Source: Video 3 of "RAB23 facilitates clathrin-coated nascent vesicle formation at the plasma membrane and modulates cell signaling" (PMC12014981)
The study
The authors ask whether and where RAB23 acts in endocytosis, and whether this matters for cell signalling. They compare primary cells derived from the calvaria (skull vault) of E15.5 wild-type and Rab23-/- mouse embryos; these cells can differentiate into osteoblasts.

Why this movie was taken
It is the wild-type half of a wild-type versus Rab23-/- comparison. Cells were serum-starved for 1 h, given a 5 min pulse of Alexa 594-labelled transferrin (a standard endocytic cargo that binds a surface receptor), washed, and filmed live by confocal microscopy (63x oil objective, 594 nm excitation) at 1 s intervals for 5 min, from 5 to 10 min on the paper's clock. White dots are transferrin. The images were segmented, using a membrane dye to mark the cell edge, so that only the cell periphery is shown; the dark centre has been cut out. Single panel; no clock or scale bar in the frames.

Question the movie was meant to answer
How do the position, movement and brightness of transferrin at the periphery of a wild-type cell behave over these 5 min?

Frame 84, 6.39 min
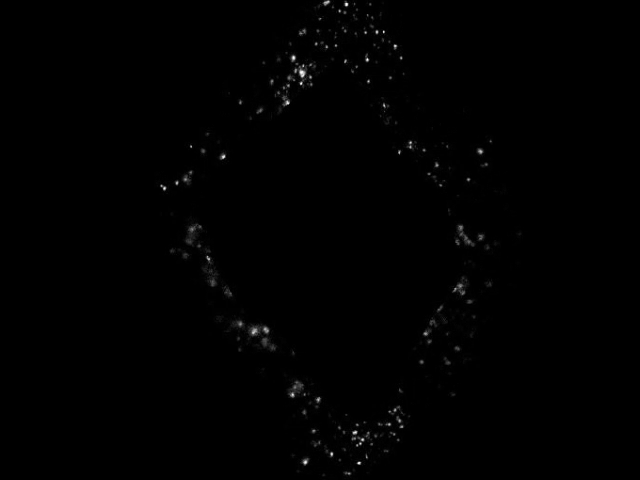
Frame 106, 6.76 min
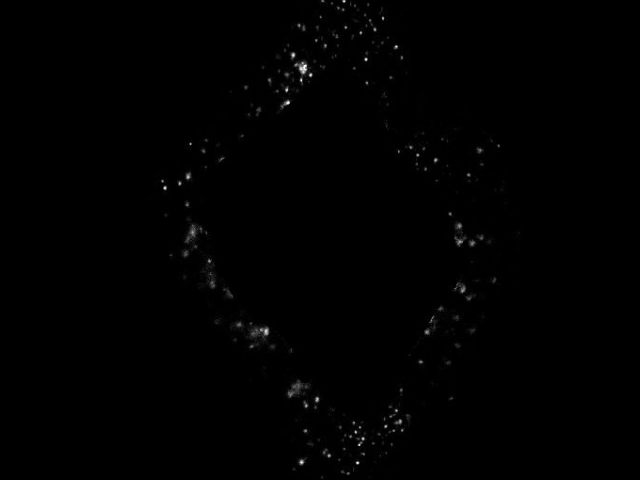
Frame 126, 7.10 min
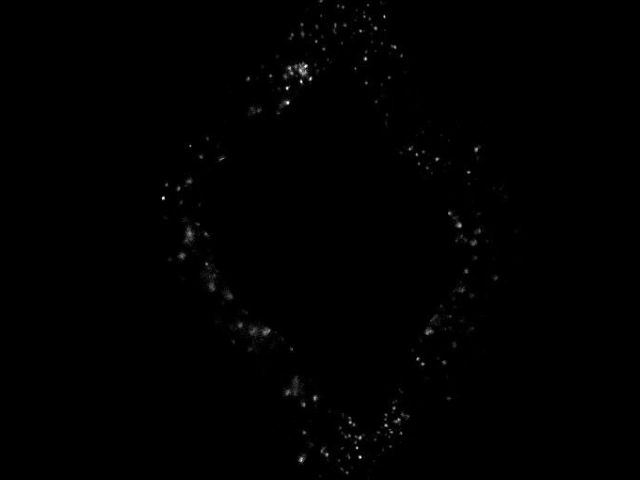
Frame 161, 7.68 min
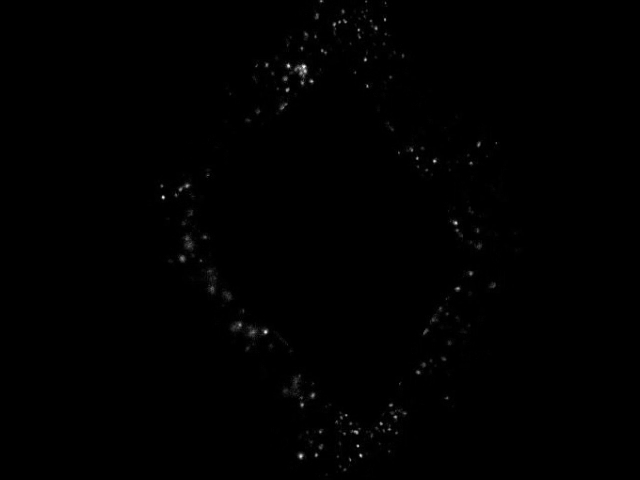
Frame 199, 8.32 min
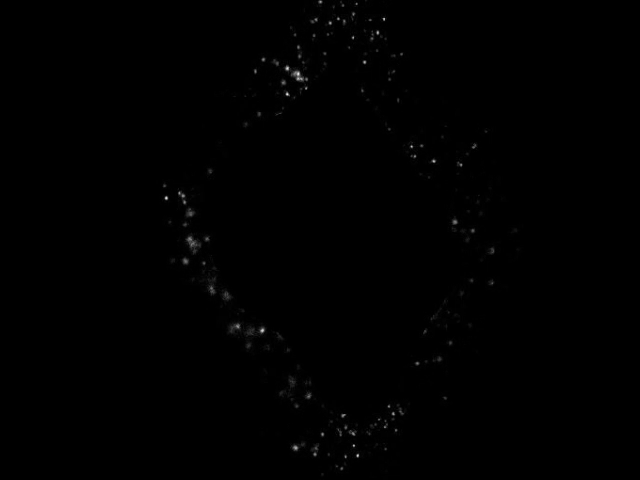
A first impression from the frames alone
One side of the cell loses its peripheral transferrin while the other side keeps its carriers. Frames: both flanks carry plenty of cargo at 5-6 min. By 9-10 min the lower opposite flank is nearly empty, while the flank below the lateral tip still holds patches and a bright pair. My notes count about 30 puncta falling to 8 on the opposite flank, against about 30-35 kept on the other. Within the losing flank, a small group toward the crowded end also survives, so the loss is local. Established: uniform bleaching of one cohort should dim all regions by similar fractions. Inference: the two sides may differ in recycling or inward transport, for instance because the cell is polarised and one side holds sorting endosomes longer. A tilted focal plane, or a flank sliding under the fixed mask, could give the same pattern. If it is real, averaging the whole periphery for wild type against mutant would hide the main effect.

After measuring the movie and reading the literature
One cell edge loses transferrin faster than another
In one wild-type cell (1 of 1 filmed this way) the lower-right edge lost about four-fifths of its visible transferrin while the lower-left edge kept about four-fifths; part of the difference arises because cargo slid under a fixed cut-out, and the cause of the rest, spots dimming and vanishing in place, is untested.

What cannot be tested comes first: no file here can tell recycling from inward transport or a change of height, and only one wild-type cell was filmed this way.

In that cell, the first reader saw one flank empty while the other kept its carriers. This is in the pixels. Between the first and last 40 frames the lower-right flank falls to 0.20 of its light and from 29 to 10 puncta; the lower-left keeps 0.82 and goes from 18 to 21. They stay together until about frame 100, then part. Shuffled sectors seldom give such a contrast (p=0.008).

The framing needs correcting. The loss is patchy, not sided: the flank between lateral tip and crowded end, beside the keeper, also empties to 0.44, and earlier.

Why? The inner cut-out is nearly static while cargo moves, outward at first and then leftward and inward on the right. Across sectors, retention follows radial displacement (rho 0.87), though in two of three periods this is not significant. Sliding under the cut-out would leave 0.64 of lower-right light. Followed in a frame moving with the cargo, retention is 0.32 against 0.79, so sliding removes about 41% (31-50%) of the log difference. The rest is local: lower-right objects dim faster than lower-left ones (p=0.01), and few tracks end at the hole (3% within 4 px, but 31% within 8 px). Spots do not broaden, and artificial blur would have been detected; objects leaving a thin section are not excluded. Uniform bleaching does not fit the regional timing.

Controls narrow the claim. The Rab23-/- ring is more even (quadrants 0.78-0.97) and hardly moves, yet its unevenness is also clustered. The two unmasked corners lose signal patchily as well. So patchy loss is not special to wild type; its strength here is seen in 1 of 1 cell.

The paper prints the same two frames in Fig. 4d, with boxes on the two emptied regions, and treats the periphery as one number in text and Fig. 4f. Without the lower right, whole-ring retention changes only from 0.52 to 0.57, so averaging hides little. Regional endocytosis within a cell is known (PMC4309520). This is a real but mixed effect, of low interest until unmasked stacks are measured in many cells.

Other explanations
1. Fixed mask alone, about 10%. For: static hole, inward slide, sector correlation, 31% of ends within 8 px. Against: sliding keeps 0.64, co-moving retention is 0.32; 0 of 8 regions other than lower right and right tip lose over 2% by sliding, yet most fall to 0.5-0.65 after frame 100.
2. Focus or height change as main cause of the residue, about 35% (overlaps the composite). For: in-place dimming, inward slide of the edge, single plane. Against: no broadening (lower-right concentration 0.49-0.50 early, 0.53-0.57 late); artificial blur of 1 or 1.5 px lowers it from 0.52 to 0.41 or 0.34, dimming alone does not. Not excluded: loss out of section, or survivors selected for focus.
3. Regional trafficking difference as main cause of the residue, about 25%. For: co-moving loss, dim-and-vanish tracks without blur. Against: emptied regions lie on both sides; no marker; 1 cell; patchy loss also in Rab23-/-.
4. Uniform bleaching as cause of the asymmetry, about 3%. Against: upper left falls before frame 100, lower right after; lower-left objects do not dim late. It may add to global loss.
5. Threshold or display artefact, about 2%. Against: summed intensity and four thresholds agree on the direction.

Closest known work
Nearest opened: PMC4309520 (passages): clathrin-mediated EGFR endocytosis polarised to the front of migrating breast cancer cells. Same: endocytic traffic differs by region of one cell. Differs: receptor, cell, known migration axis. PMC2533098 (passages): myosin-Vb tethers peripheral endosomes and retards transferrin transport inward in HeLa; a possible retention mechanism, not regional around the rim. PMC12014981 (source, opened): same cell, reports the drop, not its sector pattern. Abstracts only: PMC12657936 (tension gradients in adherent cells), PMC12649363 (endocytosis in confined migration). Left as new: only the sector-by-sector timing of a transferrin pulse in 1 calvarial cell; not found in 8 searches.

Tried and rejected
Threshold artefact: rejected. Uniform bleaching: rejected as cause of asymmetry. Mask sliding as sole cause: rejected by co-moving measurement with bootstrap. Simple defocus with broadening: not seen, with a blur control that would have been detected. Cargo emerging on the keeper side as main source of its retention: only 6% of late light. Left-versus-right polarity: rejected as stated. 'Unevenness is absent in Rab23-/-': rejected; weaker but clustered. 'Averaging hides the main effect': little support; without the lower right, whole-ring retention goes from 0.52 to 0.57, first/last-frame ratio from 0.64 to 0.70.

